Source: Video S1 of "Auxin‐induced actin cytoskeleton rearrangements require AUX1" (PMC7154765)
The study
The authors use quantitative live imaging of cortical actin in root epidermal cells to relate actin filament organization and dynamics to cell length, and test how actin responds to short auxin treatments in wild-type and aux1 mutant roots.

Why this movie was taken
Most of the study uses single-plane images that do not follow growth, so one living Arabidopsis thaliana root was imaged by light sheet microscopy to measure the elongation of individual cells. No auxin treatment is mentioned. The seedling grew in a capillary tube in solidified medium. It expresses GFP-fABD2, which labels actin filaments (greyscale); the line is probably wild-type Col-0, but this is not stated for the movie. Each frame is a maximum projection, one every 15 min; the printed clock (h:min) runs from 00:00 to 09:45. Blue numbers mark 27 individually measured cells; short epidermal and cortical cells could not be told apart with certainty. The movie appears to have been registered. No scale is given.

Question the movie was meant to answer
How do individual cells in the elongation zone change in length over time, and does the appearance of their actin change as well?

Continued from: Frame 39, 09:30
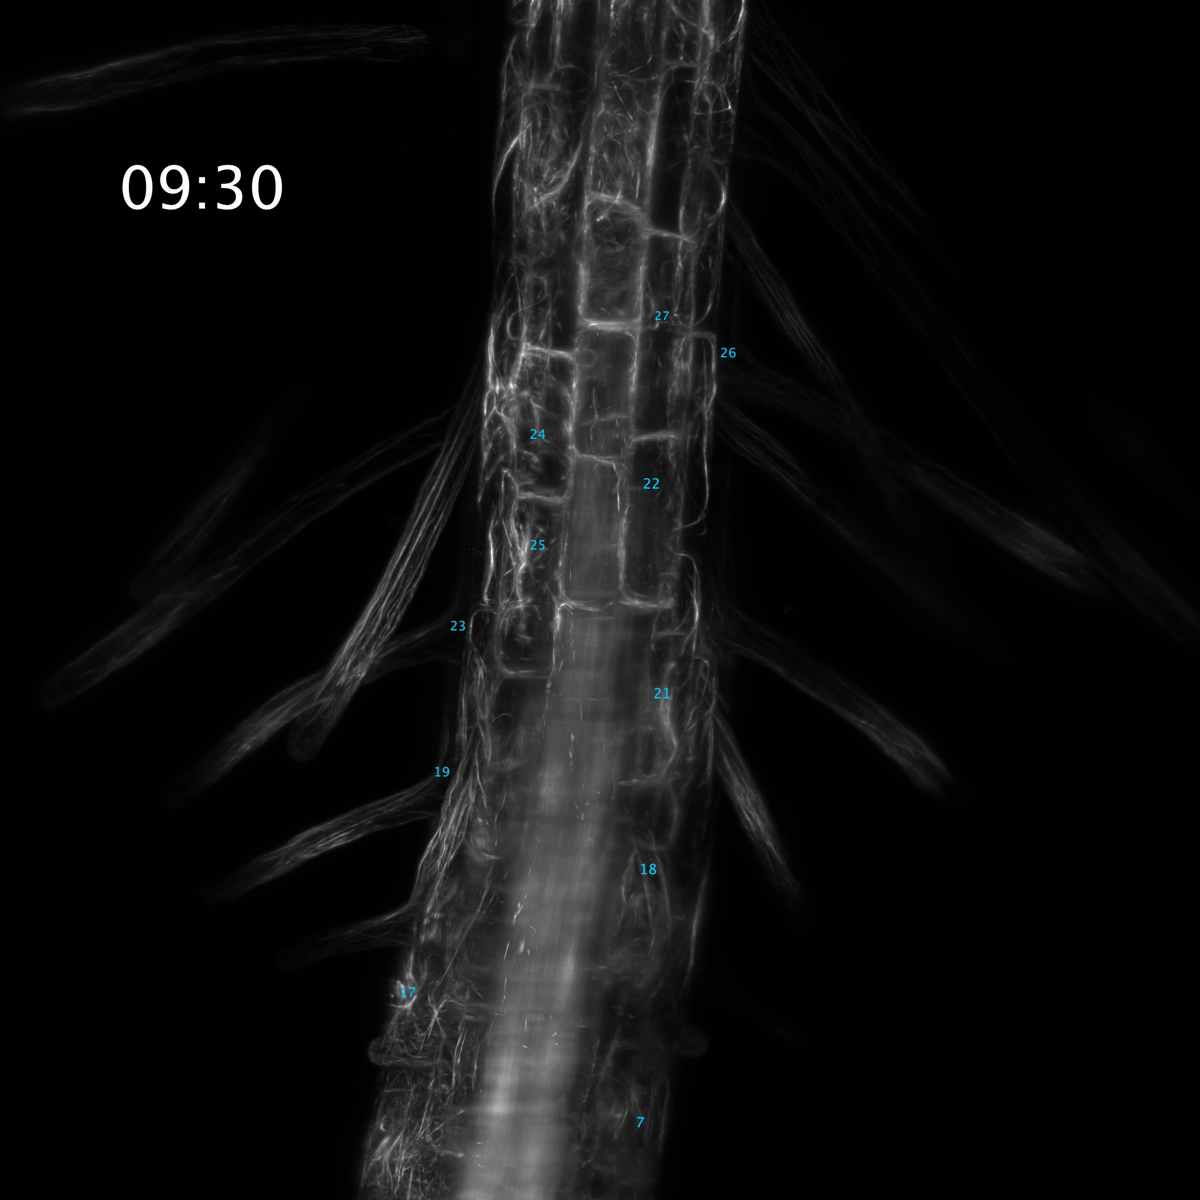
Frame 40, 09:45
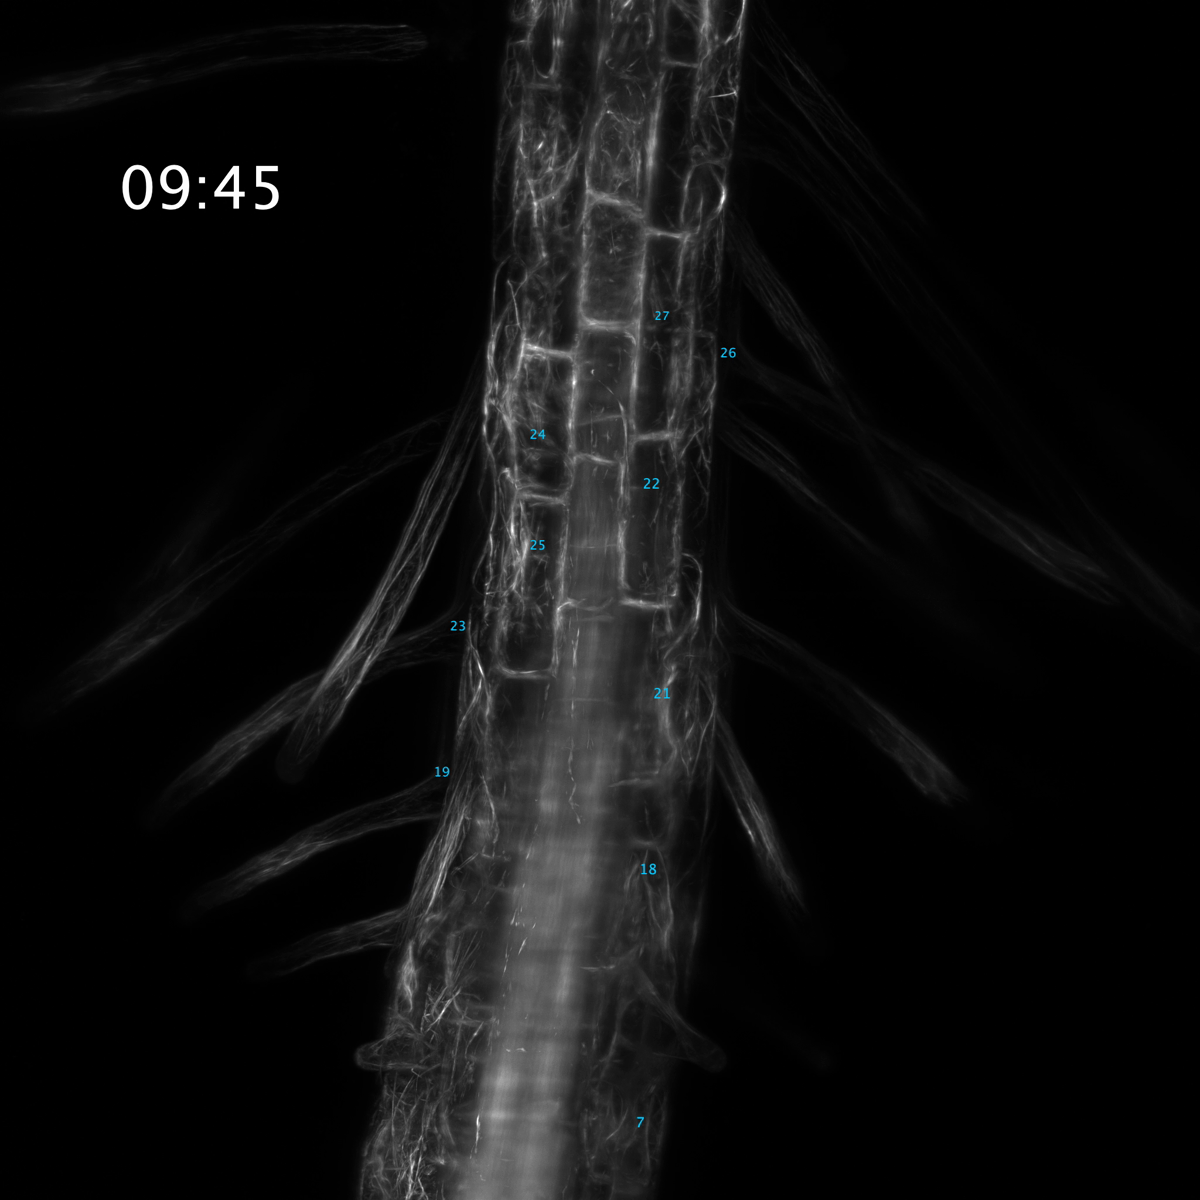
Root-hair growth now dominates what remains in view, while elongation along the axis continues only at the tipward edge. The end walls of 22, 24 and 25 hold position and cell 18 stays fixed, but the tissue around and below cell 7 still moves tipward at about a third of the peak rate, so cell 7 is probably still lengthening slowly although its label does not move. The bulge just tipward of 17 protrudes further with its base nearly in place. The one between 18 and 7 becomes a tapered hair, with actin running from its parent cell, and the hairs near 19 and 23 lengthen visibly. Growth is thus redirected from the whole cell wall to a local tip.

The star-like actin beside 17 loosens into an elongated patch and a sheaf of oblique strands, so this gathering too was transient.

Across the movie, cells elongate in a limited burst that passes tipward. The transverse bands spread apart because they are the cells' end walls, and longitudinal bundles appear between them as cells lengthen. This links bundling and elongation in time, but shows neither cause nor any effect of auxin.

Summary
An Arabidopsis root lengthens as cells leave the meristem, elongate in a limited burst under turgor and then stop. The resulting growth front stays near the tip, which moves away from the older root. At 00:00 the tracked cells are short, with closely spaced end-wall bands and few other actin strands. The tip's advance falls to about half by 01:45–02:00, then recovers to above its starting rate, peaking near 0.4 root widths per hour at 04:15–05:15. Until 03:15 stretching is concentrated shootward of cell 18, while younger cells are mostly carried. Yielding then spreads tipward, reaching 18–7 strongly by 04:45–05:30 and 17–14 by 07:15. Older cells stop first: 27 by about 05:30, 24, 22 and 25 by 06:30, and tissue down to 18 by about 08:15. Cell 7 still lengthens slowly at 09:45. Longitudinal bundles and loops follow this front, appearing around 26 by 02:00, 22–25 by 04:45 and 19–17 by 09:30. Root hairs emerge as axial growth ends, reaching the tissue between 18 and 7 by 09:15. Growth is thus redirected from the whole cell to a local tip.

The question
The movie answers it for several cells. Measured between end walls, cell 22 lengthens about 2.8-fold, 25 about 2.9-fold, 24 about 2.3-fold and the older 27 about 1.8-fold. Cells 22, 24 and 25 each gain only 7–11% in the first 45 min, about 11–26% per 45 min between 04:00 and 05:30, and almost nothing after 06:30. The 18–7 spacing grows more than fourfold and has not clearly stopped. Several labels stay fixed or jump, so cells followed only by labels remain approximate, and no scale is given. Actin appearance changes alongside, from mostly end-wall bands to added longitudinal bundles and loops (compare 00:00, 05:30 and 09:45). The early bands are end walls that spread apart, not a transverse array that reorients. Focus and projection may reveal some strands. Cause and auxin's role are untested.

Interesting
1. Star-like actin foci form in flank cells before those cells make hairs: 26 (04:00, dome at 04:15), probably 20 (04:30–05:30, bulge by 06:15), the cell between 18 and 7 (07:30–08:00, bulge by 09:15) and beside 17 (09:00, bulge by 09:15). Another, at an end wall above 24, lasts from about 05:30 to 08:00 without a hair seen, so not every focus predicts one. They may be actin around the nucleus; in other work F-actin carries the nucleus to the hair initiation site (PMC13596882). I am fairly confident of the sequence, not of the identity. A nuclear marker with faster imaging would test it.

2. Root growth dips by about half around 01:45–02:00 and then more than doubles, while hairs keep forming. Recovery from mounting or a response to light could explain it. I am confident of the dip, since the older tissue stays fixed, but not of its cause. Repeats with different settling times and light doses would help.

3. One stele segment brightens from 03:30 to 04:00, holds to 04:45 and fades by about 05:45; similar strips lie across the stele earlier. It could be protophloem, which rearranges and loses much of its contents as it matures (PMC5762813), but stress, reporter level or depth could explain it. My confidence is low. A protophloem reporter and depth-resolved stacks in several roots would help.

